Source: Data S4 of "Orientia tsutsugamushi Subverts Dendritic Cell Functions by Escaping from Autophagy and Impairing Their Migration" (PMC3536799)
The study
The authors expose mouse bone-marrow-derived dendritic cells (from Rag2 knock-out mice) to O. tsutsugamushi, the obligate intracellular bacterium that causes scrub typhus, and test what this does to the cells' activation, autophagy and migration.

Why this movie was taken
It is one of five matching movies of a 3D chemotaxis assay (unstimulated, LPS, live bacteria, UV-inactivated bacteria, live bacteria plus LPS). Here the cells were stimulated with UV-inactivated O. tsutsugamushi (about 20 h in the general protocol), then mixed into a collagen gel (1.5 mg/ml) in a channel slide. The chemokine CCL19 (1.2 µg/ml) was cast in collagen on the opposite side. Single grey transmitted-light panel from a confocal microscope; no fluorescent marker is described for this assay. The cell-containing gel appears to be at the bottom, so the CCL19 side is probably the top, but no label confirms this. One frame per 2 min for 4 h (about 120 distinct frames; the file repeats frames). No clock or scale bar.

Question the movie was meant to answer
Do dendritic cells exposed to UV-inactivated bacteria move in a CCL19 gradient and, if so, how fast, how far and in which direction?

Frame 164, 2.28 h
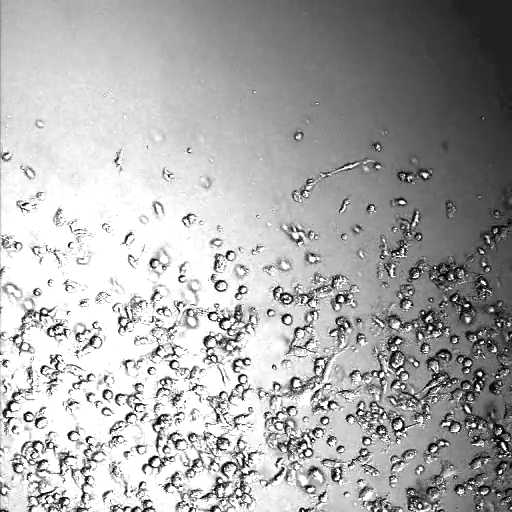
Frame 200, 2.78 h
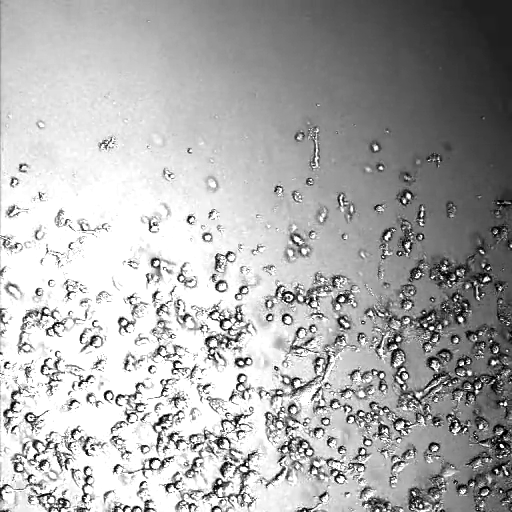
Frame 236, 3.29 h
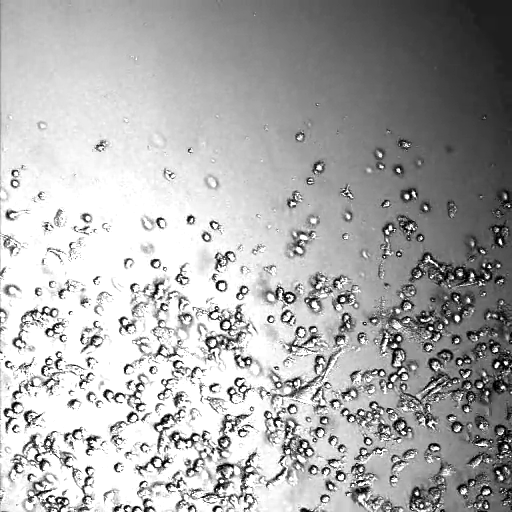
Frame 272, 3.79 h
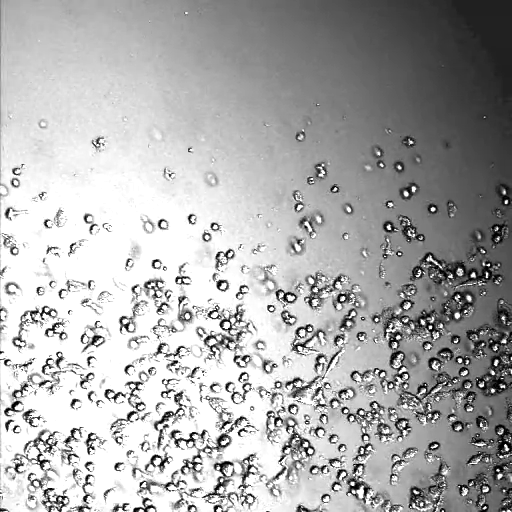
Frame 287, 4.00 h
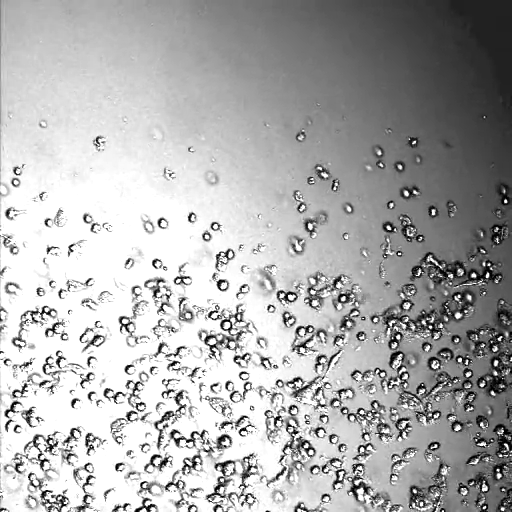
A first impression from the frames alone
Crawling stops almost everywhere within about half an hour, in regions that see different chemokine levels. Seen: cells that had been stretching and travelling keep nearly the same positions from about 3 h to the end, both ahead of the border and deep in the gel, while slight ruffling continues. The notes put movers at about one cell in fifty by 3.3-3.8 h, against roughly a sixth in the unstimulated and LPS movies. Known: a weak or flattened CCL19 gradient should remove direction but leave random crawling. Inference: a shared cause such as energy or health failure, drying, heat or light damage, or a delayed effect of the inactivated bacteria. One well only.

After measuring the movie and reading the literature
Crawling dendritic cells nearly all stop after three hours
In one four-hour movie, immune cells exposed to killed scrub-typhus bacteria crawl for almost three hours and then nearly all stop, both near and far from the chemical lure; the cause is untested, and a failing chamber or an energy shortage is the likeliest guess.

Dendritic cells exposed to UV-inactivated Orientia crawl for most of this movie and then nearly all stop; this part is seen. At 0.5-2.5 h, 210 of 2266 tracked patches made a net move above 8 px in 10 min; from 3.5 h, 0 of 391 did, including 0 of 71 at the front and 0 of 135 in the unsaturated right gel. A second measure falls from 0.25 to 0.03. As a control on the tracker, 15 of 58 early movers were still moving after the same kind of wait, but only 1 of 45 late ones.

The stop is not total. A few front cells change shape or creep to the end, and 8% of front patches still fail to match. Front, border, middle and bottom reach the halfway point at 2.95-3.12 h, with wide overlapping intervals. 'Within half an hour' holds for the steep step in the front and middle; the border and bottom fade over about an hour.

Imaging faults do not account for it. Drift is tiny, frames are evenly repeated, focus and background are steady, and clipping early frames to match changes little.

No other movie collapses from an active state, but two decline late: unstimulated 335 of 1681 to 18 of 270, and live bacteria 107 of 2054 to 4 of 324. Both LPS movies keep moving. With one well per condition, a bad well and a condition effect cannot be told apart.

The cause is untested. A failing chamber or energy shortage fits best: regions stop at similar times, most shape change is lost too, and other wells fade. Glucose limitation is known to slow and round DCs, but no fuel, pH, temperature or viability was measured. Simple gradient decay should leave random crawling, and a CCL19 gradient lasted five hours in a comparable chamber. Against my reading, the upward bias of movers also weakens late, from 79 of 113 to 21 of 37, so a change in guidance may contribute. Light and a bacterial effect remain possible.

The paper does not report the stop. Figure 5 averages over four hours and gives UV-treated cells the lowest velocity; mixing a moving and a stopped phase could add to that (inference). Figures 6-8 have no relevant time course. The finding is mainly a caution about whole-movie averages. Replicate wells, wells first imaged after 3 h and a viability or ATP reading would decide.

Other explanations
1. Effect of the bacteria when no LPS is added, about 15%. For: the two movies with bacteria and no LPS end with fewest movers (0 of 391 and 4 of 324), OT+LPS stays at 129 of 458. Against: one well each; live OT is low from the start; unstimulated cells also fall threefold without bacteria.
2. Loss or flattening of the CCL19 gradient, or desensitisation in uniform CCL19, about 12%. For: movers go up in 79 of 113 (0.5-1.5 h), 63 of 97 (1.5-2.5 h), 21 of 37 (2.5-3.5 h); mean rise 4.6, 3.7, then 1.0 +/- 1.6 px, so direction may fade before or with the stop, though the last set is small. Against: random crawling should remain; unstimulated cells crawl without clear upward bias; a CCL19 gradient lasted 5 h in a comparable chamber (PMC9234131). Uniform CCL19 was not tested.
3. Light damage alone, about 8%. For: recorded brightness on the right roughly triples (45 to 145) over about 1.5-2 h. Against: recorded brightness is not dose; brighter wells keep moving; the stop follows the plateau by about an hour. Blue light of high intensity slows PC3 cells (PMC8718804); this movie's light is not described.
4. Movers left the plane or field, about 6%. Against: object numbers stay near 190 per sampled frame; 45 of 50 late movers were followed to the end. Automatic tracks can hop, so this is not closed.
5. Focus, saturation or repeated frames, about 4%. Against: checks.

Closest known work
Nearest, opened in passages: PMC6018630. Same - DC slowing and rounding when glycolysis is limited, recoverable on adding glucose, so not simply death; weak stimuli give no lasting glycolytic switch. Differs - glucose withdrawal or 2-DG was imposed; no Orientia, no spontaneous stop. Left as new: only the timing and extent of a late stop in one UV-Orientia well.
PMC9234131, opened in passages: DCs in 3D collagen with CCL19, gradient present for 5 h; no arrest in the passages read.
PMC8718804, opened in passages: light slows PC3 tumour cells; other cell and light.
PMC9813216, opened by keyword only, no match for inactivated or motility.
PMC4583262 and PMC3526591, abstracts only: Toxoplasma-infected DCs in 3D collagen; a 3D chemotaxis assay.

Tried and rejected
Raw frame difference as a motility measure: confounded by the brightness ramp and clipping, replaced by locally normalised matching. Clipping simulation: explains only a small part. Stopping wave: settle time against y r = -0.21, against x 0.10 (83 cells), weak; a small stagger is not excluded. Elongated-cell share as an arrest marker: no consistent fall. Debris in the cell-free top as a fluid-flow test: too noisy. First bootstrap treated observations as independent; repeated by tiles, with wider intervals. Comparing mover fate only with LPS wells: replaced by an earlier window of the same movie (15 of 58 against 1 of 45).

